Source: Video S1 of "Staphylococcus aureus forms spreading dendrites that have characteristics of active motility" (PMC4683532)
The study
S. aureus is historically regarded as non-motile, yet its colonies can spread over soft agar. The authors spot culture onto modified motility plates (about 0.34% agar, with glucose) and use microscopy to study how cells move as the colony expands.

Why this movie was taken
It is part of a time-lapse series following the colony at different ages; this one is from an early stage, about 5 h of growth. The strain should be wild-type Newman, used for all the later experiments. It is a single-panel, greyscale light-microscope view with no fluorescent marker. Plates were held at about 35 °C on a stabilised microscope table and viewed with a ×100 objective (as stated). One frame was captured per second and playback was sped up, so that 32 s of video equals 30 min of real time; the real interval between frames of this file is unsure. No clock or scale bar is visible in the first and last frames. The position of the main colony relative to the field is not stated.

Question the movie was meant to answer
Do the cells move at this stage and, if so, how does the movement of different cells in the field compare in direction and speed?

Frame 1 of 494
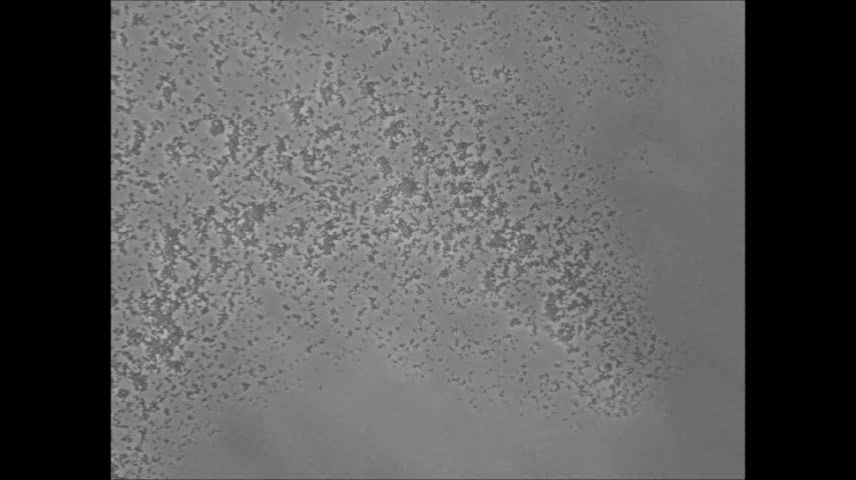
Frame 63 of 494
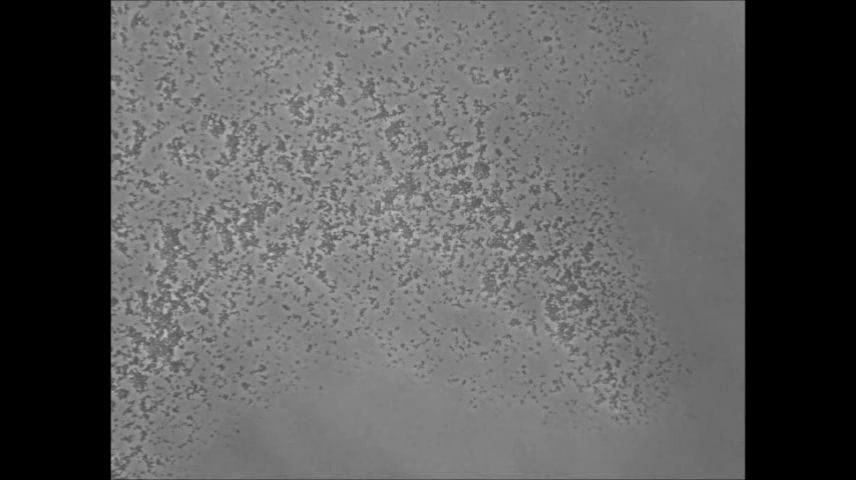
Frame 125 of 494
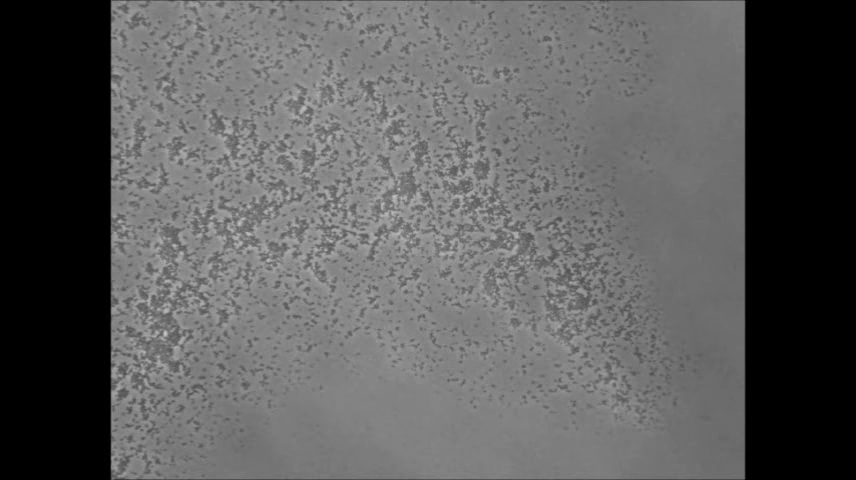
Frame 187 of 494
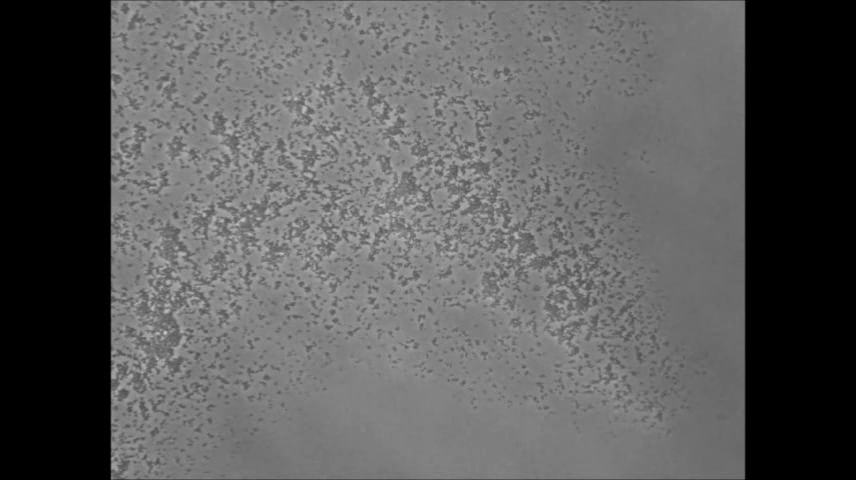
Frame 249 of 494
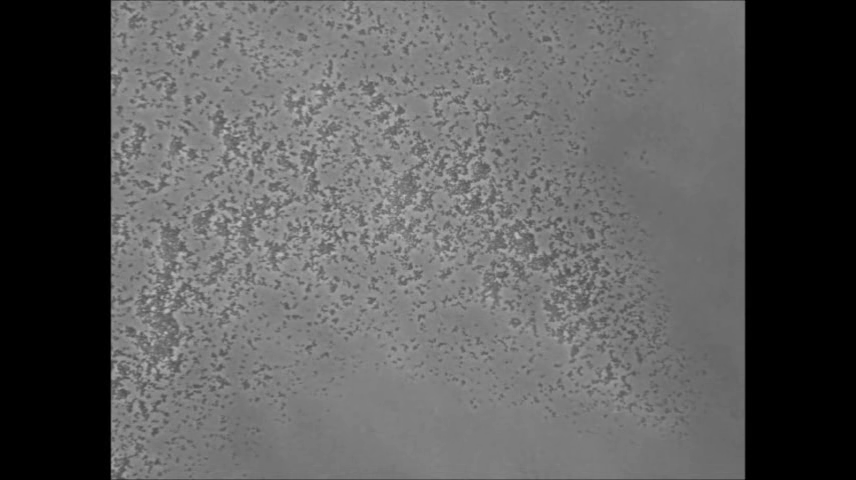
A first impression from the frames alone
Cocci fall into two states, anchored or drifting at one common speed, with little in between. Seen: drifting singles and groups share one heading and nearly one speed (about 0.12 cell widths per frame, half the paths within about 20%), while clumps beside them do not move. About a tenth of the cells move at any moment. Established: drag near a surface usually slows cells by an amount that depends on size and gap, so a cell rolling or creeping on agar should show a broad range of speeds. Inference: cells may float freely once the liquid film locally exceeds cell height and be pinned by the meniscus when it does not, giving an on/off switch set by film thickness more than by adhesin strength. A mobile upper layer passing over a gripping lower layer is an alternative.

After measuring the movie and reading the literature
Drifting cocci share a top speed; many lag
In this one movie most S. aureus particles on soft agar sit still while some drift beside them up to a shared local top speed that hardly depends on group size, and many others move at slower, in-between speeds, so movement is not a clean on/off switch.

Tests missing: film depth, adhesin mutants and flow tracers do not exist for this movie, and neighbour swaps and false switches in tracking were not calibrated. No cause is therefore shown.

The movie shows S. aureus particles on soft agar at about 5 h. The first reader proposed two states, anchored or drifting at one speed, with little between, and a film-thickness switch.

Part is right. With duplicate frames removed, fixed particles lie beside drifters with near-parallel paths and sharp starts and stops. Of 26,785 track segments scaled to the local drift speed, most are near zero and a second peak sits at 1.0-1.1 with a sharp upper edge. Within that peak (1,137 segments) speed hardly changes with group size; the whole field has a tiny trend (rho 0.06, p=0.043), while each region tested shows none. This is what riding in a common liquid sheet predicts.

'Little in between' is wrong. In the bay, the fairest region, 630 of 3,004 segments run at 20-70% of the local speed and 470 at 80-130%, with equal frame counts. Backward motion of similar size is rare, 12 segments against 318. Synthetic cells allowed only to stop or go gave 4 of 223 segments in that range. Against a large slow class, clean segments of at least 22 frames are fewer slow than fast, 149 to 229, and the drift field, fitted to fast windows only, inflates the slow class where flow is weak. So I claim many slow movers, not a majority.

The mechanism is not supported. Movers pass near fixed particles, 37% within a particle width, so a depth switch would have to act particle by particle; that is not excluded. The two-layer reading is unresolved: about half of 57 movers aimed at strong obstacles reappear beyond, above control but below clear paths. Slower movement near fixed material favours contact; the higher share of large groups at full speed counts against it.

Repeats are not testable. S2 shows a clearer gap, against a continuum, but its movers are mainly the comet head and a wave; S3 is too small.

The source already reports common drift, and Lin 2016, the nearest paper opened, reports stationary bottom cells under others moving at one speed. The headline is known. Left as new is the measured ceiling and slow class, a modest refinement from one compressed movie.

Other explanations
1. Film-thickness switch with meniscus pinning (first reader). Against: intermediate speeds in S1; movers close to fixed particles (median 5 px, 37% within 4 px). For: abrupt starts and stops and the clearer gap in S2. Film depth is unmeasured, so pinning of individual clumps is not excluded. About 0.15.

2. Mobile upper layer over a gripping lower layer, as in Lin 2016. For: movers aimed at a fixed particle are found at the predicted far side in about half of 57 strong-obstacle cases (0.49, offset control 0.21) and 0.70 of 84 weaker ones (control 0.36). Against: clear paths give 0.83 of 923 (control 0.21), and fixed objects occupy about 3% of mover paths against 11-13% at 8-12 px to the side. That deficit is partly forced, since detection fails over a dark fixed cell. About 0.25; can coexist.

3. Speed set by height in a sheared film, without adhesion: gives slow speeds and a ceiling, does not by itself explain stops. About 0.2; can coexist.

4. Analysis or codec artefact making the slow class: injection and backward-noise checks argue against it, but neighbour swaps, the truncated drift field and compression before decoding are untested. About 0.1.

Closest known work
Nearest, passages opened: PMC4850448 (Lin 2016): S. aureus HG001 on soft agarose; a few bottom bacteria stationary while those on top move, all in one general direction at the same speed; confocal shows floating. Same: fixed plus common-speed drift in water. Differs, and so left as new: measured speed distribution with a slow class, a ceiling nearly independent of group size, and a fixed majority in a sparse field.

PMC4683532 (source, opened): common drift only.

PMC3436756 (Tsompanidou 2012, passages opened): FnbpA, FnbpB, ClfA and ClfB counteract colony spreading; colony scale, no cell speeds in the passages seen.

PMC11323471 (passages opened): passive lubricated spreading on mucin; no cell speeds in the passages seen.

Titles and openings only: PMC4613199 (bead maps of B. subtilis surfactant film), PMC9476585 (film thickness and hydraulic transport).

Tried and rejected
Raw windowed speeds without local normalisation hid the second peak. Speed against size over all movers is positive (rho 0.25; 0.20 with another background) and is not relied on, since the short background window may erode slow particles. S2's bimodal histogram was not counted, for or against, because its movers lie mainly in the comet head and wave. My earlier wording that slow movers equal or outnumber fast ones was narrowed, because long clean segments show the reverse, 149 to 229. Speed in µm/s is not given: S1 scale and frame interval are unsure.

